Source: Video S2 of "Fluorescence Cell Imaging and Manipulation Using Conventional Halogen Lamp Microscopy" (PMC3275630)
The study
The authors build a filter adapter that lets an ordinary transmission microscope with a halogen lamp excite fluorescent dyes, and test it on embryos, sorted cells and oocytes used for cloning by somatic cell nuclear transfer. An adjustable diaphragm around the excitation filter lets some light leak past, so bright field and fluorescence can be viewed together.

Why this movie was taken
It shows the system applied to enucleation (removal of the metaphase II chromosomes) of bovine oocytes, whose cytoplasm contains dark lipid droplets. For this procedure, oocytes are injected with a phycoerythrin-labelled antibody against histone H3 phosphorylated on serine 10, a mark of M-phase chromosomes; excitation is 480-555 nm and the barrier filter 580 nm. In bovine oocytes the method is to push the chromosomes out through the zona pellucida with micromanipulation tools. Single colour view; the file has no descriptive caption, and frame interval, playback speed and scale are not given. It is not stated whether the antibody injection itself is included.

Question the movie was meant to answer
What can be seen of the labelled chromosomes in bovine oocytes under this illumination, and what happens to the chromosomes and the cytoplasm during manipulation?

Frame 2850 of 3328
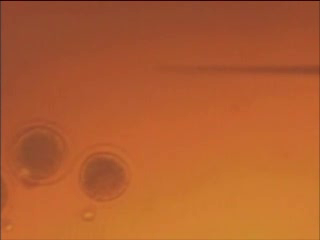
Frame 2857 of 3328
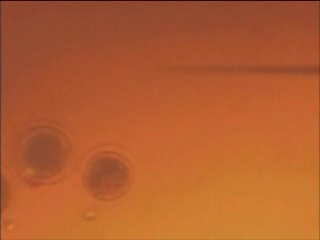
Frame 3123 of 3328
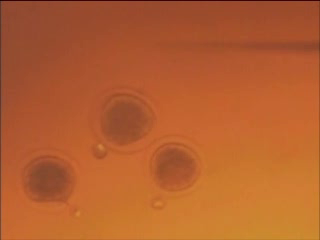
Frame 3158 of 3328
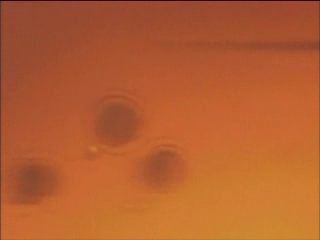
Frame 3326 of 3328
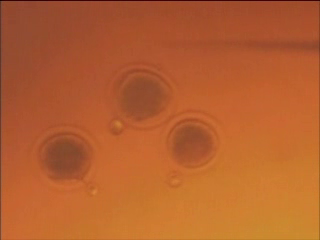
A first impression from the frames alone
The flat margin and thread may mark the zona slit and an unsealed bridge to the karyoplast. Two of the final oocytes look round. The third has a nearly straight margin on the side facing its labelled body, and a thin thread runs from one end of that margin to the body. Both persist through stage moves, and oocyte and body keep about the same spacing. Rubbing a needle through the zona should leave a cut along a chord, so the straight edge could be the slit seen side-on, with the thread leaving at one end. The thread could be a cytoplasmic bridge, a membrane tether or a zona strand. If it is a bridge, the cell sealed poorly after losing its chromosomes, and the karyoplast still shares membrane or cytoplasm with the cytoplast. The flattening could instead be cortex still under tension where the bud was pinched off.

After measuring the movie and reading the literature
Flat-sided cow egg with strand to expelled chromosomes
After its chromosomes were pushed out, one of three cow eggs in the final scene has a flat side ending in a corner, from which a fine strand runs toward the expelled body; the flat side belongs to the cell and not its shell, and what the strand is made of is unknown.

The decisive tests are missing. Nothing in this movie labels membrane or actin, follows dye exchange, changes focus systematically, or pulls this oocyte from its body. Whether the strand is a bridge, and whether the cell sealed badly, is therefore untested.

What is seen comes from 1 of 3 oocytes in the last scene. Its lower edge is straight: the straightest 54-degree stretch departs from a line by only 0.09-0.10 px in two separate averages, against 0.39-0.47 px for the right-hand oocyte and 0.35 px for the upper one, measurable once. The sharpest corner of the outline lies where a dark strand leaves toward the expelled body. The strand is 7-10 grey levels deep near the cell, with a standard error of 0.4-0.7, in three averages, and fades toward the body.

The first reader took the flat edge for the cut in the zona seen side-on. That is not supported. Under the edge the zona's outer ring keeps a nearly constant radius, in every sector measured and both averages. The flat edge is the cell surface. The ring cannot be followed behind the body and strand, or well at the sides, so the cut itself is not seen; placing it at the corner is inference.

The source paper's Fig. 4A-B helps. Its 1 enucleated bovine oocyte has a nearly straight edge ending in a corner that points at its body, with a faint break in the zona there. No strand is clear and the text passages read do not mention the shape. The outline is thus already in print, uncommented.

Several results weaken the tether reading. Two of three final oocytes show no strand. The upper oocyte is irregular in directions away from its body, and the flat edge has a second corner without a strand. Steady spacing means nothing, since this pair moved only with the stage. The upper pair moved together when the needle pushed, but contact would do the same. One other oocyte was egg-shaped under the needle and later looked rounder, judged by eye.

Residual membrane or cytoplasm at the exit is my best guess (0.55); the wall of the cut or a zona shred is the main rival (0.25). Open continuity gets 0.15. Video S1 cannot test it. Papers opened at keywords described enucleation but gave no strand passage. Bovine blastocyst rates match controls, which says nothing about this cell. This is a modest by-product of the method, real in shape and unresolved in substance.

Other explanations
1) Flat edge is the zona slit seen side-on: against, zona ring keeps its radius in all five 15-deg sectors under the edge, in both averages. About 0.05.
2) Strand is the wall of the zona cut or a zona shred without membrane: for, it spans about the zona thickness and Fig. 4A shows a zona contrast break without a strand; against, it starts at the ooplasm corner. About 0.25.
3) Irregular or stiff cortex after manipulation or volume loss, unrelated to any link: for, the upper oocyte is irregular away from its body and the flat edge has a second, strandless corner; against, the sharpest corner coincides with the strand. About 0.15 alone; may coexist.
4) Debris at another depth: alignment with corner and body in three averages argues against it, but no focus series exists. About 0.04.
5) Compression or sharpening artefact: found in separate averages, stage positions and colour channels; frames of one compressed clip are not fully independent. About 0.01.

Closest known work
Nearest: PMC3275630, the source (opened). Same: cornered bovine ooplasm facing its expelled body in Fig. 4A-B. Left as new: a strand at the corner and measurement of the flat edge, in 1 oocyte. PMC6469772 (opened at keywords): camel enucleation by removing a demecolcine-induced protrusion from zona-free oocytes; no zona cut, no strand passage found. PMC4606838 (opened at keywords): review of zona-free cloning; no residual-bridge passage found. PMC10553349, PMC9648687 (opened at keywords): removal of spindle or pronuclear karyoplasts; no tether passage found. PMC6383574 (opened at keywords): bovine cytoplasm replacement; no strand passage found. PMC3953396 (search abstract only): demecolcine membrane protrusion in pig oocytes. Necks of membrane when cytoplasm is drawn through a zona hole are, to my knowledge, familiar to practitioners; no paper I opened documents it. The search covers titles and abstracts only.

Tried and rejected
Results against or failed: (a) first contour and zona tracing jumped to the lipid mass and noise, and gave scattered zona radii (32.6-42 px); redone in checks. (b) Upper oocyte has a straight stretch (0.35 px) and blunt corners not facing its body; its second trace slipped to the zona and is discarded. (c) A second, strandless corner on the flat oocyte. (d) The claim in my earlier draft that the zona ring is unbroken was too strong: it is unmeasured at the corner and too weak at the sides. (e) Body spacing as tether test: uninformative; for the right-hand pair the offset drifted about 1 px. (f) Needle-moved upper pair: oocyte about (-3,+9), body about (-4,+6) px from frame 3037 to 3067; consistent with contact with the zona as well as a link, and early template matches were poor. (g) The flat oocyte could not be traced back to its own enucleation because the clip is edited. Tests that cannot be run: focus series, membrane dye, F-actin, photobleaching, pulling this pair.

